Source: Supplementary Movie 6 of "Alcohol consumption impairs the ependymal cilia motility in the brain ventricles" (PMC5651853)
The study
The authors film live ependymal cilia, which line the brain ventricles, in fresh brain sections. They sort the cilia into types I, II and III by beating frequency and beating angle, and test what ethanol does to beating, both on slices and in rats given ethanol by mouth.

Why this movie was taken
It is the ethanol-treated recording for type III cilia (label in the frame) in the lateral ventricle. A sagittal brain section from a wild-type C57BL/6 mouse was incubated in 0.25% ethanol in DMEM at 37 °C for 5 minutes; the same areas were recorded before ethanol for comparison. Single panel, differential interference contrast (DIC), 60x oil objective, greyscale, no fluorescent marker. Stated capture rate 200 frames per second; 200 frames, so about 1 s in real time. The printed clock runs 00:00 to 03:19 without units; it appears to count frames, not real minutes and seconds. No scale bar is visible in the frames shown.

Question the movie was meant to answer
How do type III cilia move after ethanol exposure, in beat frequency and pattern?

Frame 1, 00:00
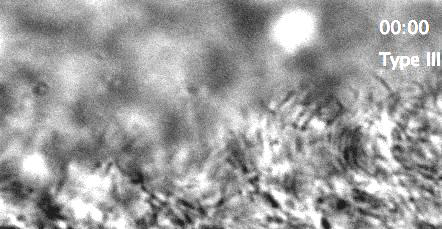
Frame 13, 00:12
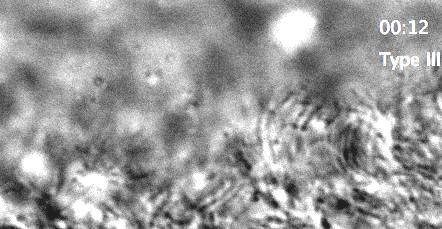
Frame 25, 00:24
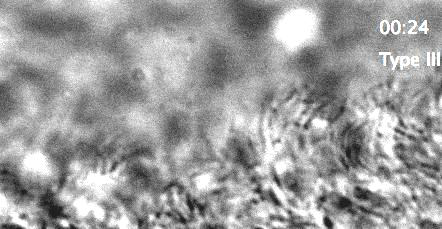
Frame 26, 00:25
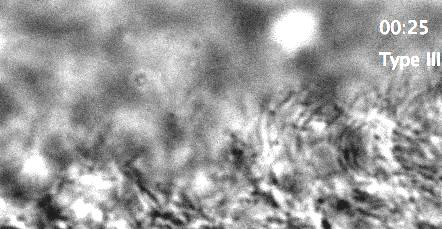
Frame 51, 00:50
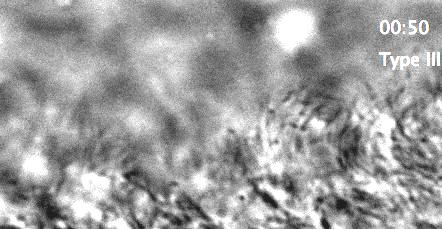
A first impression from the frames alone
One field labelled type III contains cilia beating about 2.7 times apart in rate. The notes measure about 56 Hz on the lower wall, about 59 Hz in the bordering tuft and about 21 Hz at the far end, all in the same ethanol and within a few cell widths. Only the slow groups meet the type III limit of 30 Hz. Type therefore looks like a property of a cell or tuft rather than of a patch of wall. If cilia are typed and averaged per field, an ethanol effect on one population could be hidden or mimicked by sampling another. Inference: cell-intrinsic control of the axoneme (dynein isoform, Ca2+ or cyclic nucleotide state, maturity) sets the rate more strongly than the shared fluid does. Uneven ethanol sensitivity is an equally open cause.

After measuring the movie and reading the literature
Slow-labelled brain cilia beat at many speeds
In one small ethanol-treated patch of mouse brain lining labelled as the slowest cilia type, separate patches of moving cilia beat at rates from about 21 to 73 beats per second, and the recording of the same spot before ethanol is mixed too.

What could not be tested comes first. There are no cell borders, no scale bar, no faster recording and no second slice, so neither the link from patch to cell nor any cause is shown.

Ependymal cilia line the brain ventricles and move fluid. The source paper sorts them into three types and places type III, the slowest (below 30 Hz), at the ventricle corners. The first reader saw one type III field containing both slow and fast cilia.

That core is real in this field. After removing stage jitter, seven areas of the ethanol movie were measured: 5 of 7 beat above 30 Hz. Only three lie on sharp tissue: the lower wall at 56.6 Hz, the far end at 21.2 and lower-right tissue at 73.0. The wall ratio is 2.7, as claimed. Frame-shuffled data gave no such areas. The tuft's separate 59 Hz is not resolved.

The main danger was aliasing: at 200 frames per second, peaks at 30 and 87 Hz could make 57 Hz an overtone of 28. As the beat drifts, those peaks move opposite to it, with slopes -3.8 and -2.2. A simulated 56.5 Hz beat gives -3 and -2; 28.25 Hz gives +0.5 and +1.5. So 56.6 Hz is the beat. Vibration explains at most 6% of the three sharp signals. Less helpful: the drift test was uninformative for three other areas and short of prediction at 73 Hz, and the far-end rate is broad.

Movie 3, the type III control, is the same tissue shifted about 159 pixels. There 3 of 4 measured areas exceed 30 Hz, although its legend gives a 30 Hz maximum. The mixture does not need ethanol. In overlapping tissue the dominant rate was 58 Hz before and 73 Hz after. Focus changed, so I do not call this a rise. Movies 1, 2, 4 and 5 gave no verdict, so the repeat is 1 of 5, in the same tissue.

The paper plots one dot per experiment and one mean per type, counted by eye, and I found no mixed field reported. The biology is not new in kind: zebrafish cilia form frequency patches that match single cells, mouse ventricle heatmaps vary across a field, and a commentary called the classes premature.

Absolute rates depend on the stated frame rate, since Methods allow 5-10 ms exposures; at half the rate 57 Hz would be 28. The ratio would stand. Depth overlap, load and damage remain possible, and axonemal control is untested. The useful point is narrow: for this published pair, one rate per field is unsafe, and comparison needs matched patches.

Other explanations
- Overtone or aliasing, one true rate: rejected for 56.6 v 28 Hz. Other areas rest on their harmonic series; the comb ranks the assigned rate first in 7 of 7 areas, narrowly for 39.0 and weakly for 21.2. About 0.03 for one rate everywhere.
- Camera or stage vibration: exists in this set (whole-tissue lines near 69 and 87 Hz in Movie 5; 93-94 Hz, and weaker lines at 57, 68, 74-75, 86-87 Hz in the Movie 6 shift trace). Against it: 3-6% rigid-motion fraction and about 30x less 73 Hz power in static tissue. About 0.03 as main cause. Isolated 80-96 Hz areas are not counted.
- Overlap in depth: true for the lumen areas, possible for the 73 Hz area. It weakens "within a few cell widths" but not "several rates in one recording". About 0.4 as a contributor.
- Uneven ethanol sensitivity or slice decline: not needed, since Movie 3 is already mixed. It may explain the 21 Hz area; the matching area of Movie 3 has no or only weak peaks (44, 62 Hz). About 0.25 as a contributor.
- Local load, damage, orientation or temperature instead of cell state: not tested. About 0.35.
- Wrong frame rate (Methods: 5-10 ms exposure): would rescale every Hz value and could put 57 near 28 Hz, under the type III limit. It leaves 2.7x unchanged.

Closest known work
Nearest: PMC9940908 (passages opened), zebrafish nose and adult brain tela choroidea. Same: beat rate is heterogeneous, in stable patches; single cells match their patch. Differs: zebrafish, no ethanol, no type scheme.
- PMC11870595 (passages opened): mouse lateral ventricle. Same: heatmaps of varying beat frequency across a field. Differs: normalised scale, flow and nNOS focus, no typing test.
- PMC6945116 (opened): commentary from the source paper's department; three classes premature, location and angle may explain them, ethanol controls uncertain. No measurement, no mixed field.
- PMC3555703 (passages opened): rat ependyma; warns that large apertures may include cilia at different frequencies. No map in the passages read.
- PMC3626944 (passages opened): rat ependyma, 0.1-1% ethanol, no significant change. Bears on the ethanol claim only.
- PMC10442439 (passages opened): explant rates 36-48 Hz by time of day; not spatial.
Left as new: only that this published type III before/after pair contains rates from all three frequency classes after ethanol (two classes among the four areas measured before).

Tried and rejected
- Lower wall as a 28 Hz beat with a strong overtone: rejected by co-drift sign, synthetic control and harmonic comb.
- 84 Hz area in Movie 3 as a fast cell: folded second harmonic of 58.0 Hz (200 - 116 = 84.0).
- 54 Hz area in Movie 6 as its own rate: treated as folded second harmonic of 73.0 (predicted 54.0, seen 53.8). Co-drift is weaker than predicted, so a separate 54 Hz cell is not fully excluded.
- Rigid vibration as the source of the 21, 57 and 73 Hz areas: rejected.
- 69 and 87 Hz over all of Movie 5: whole-tissue vibration, gone after registration.
- Kymographs: too dense and noisy to count beats by eye, so rates rest on spectra alone.
- Separate 59 Hz tuft: not resolved.
- Movies 1 and 4 fringes: few usable peaks, no verdict.
- A percentage ethanol effect per patch: not claimed, focus differs.

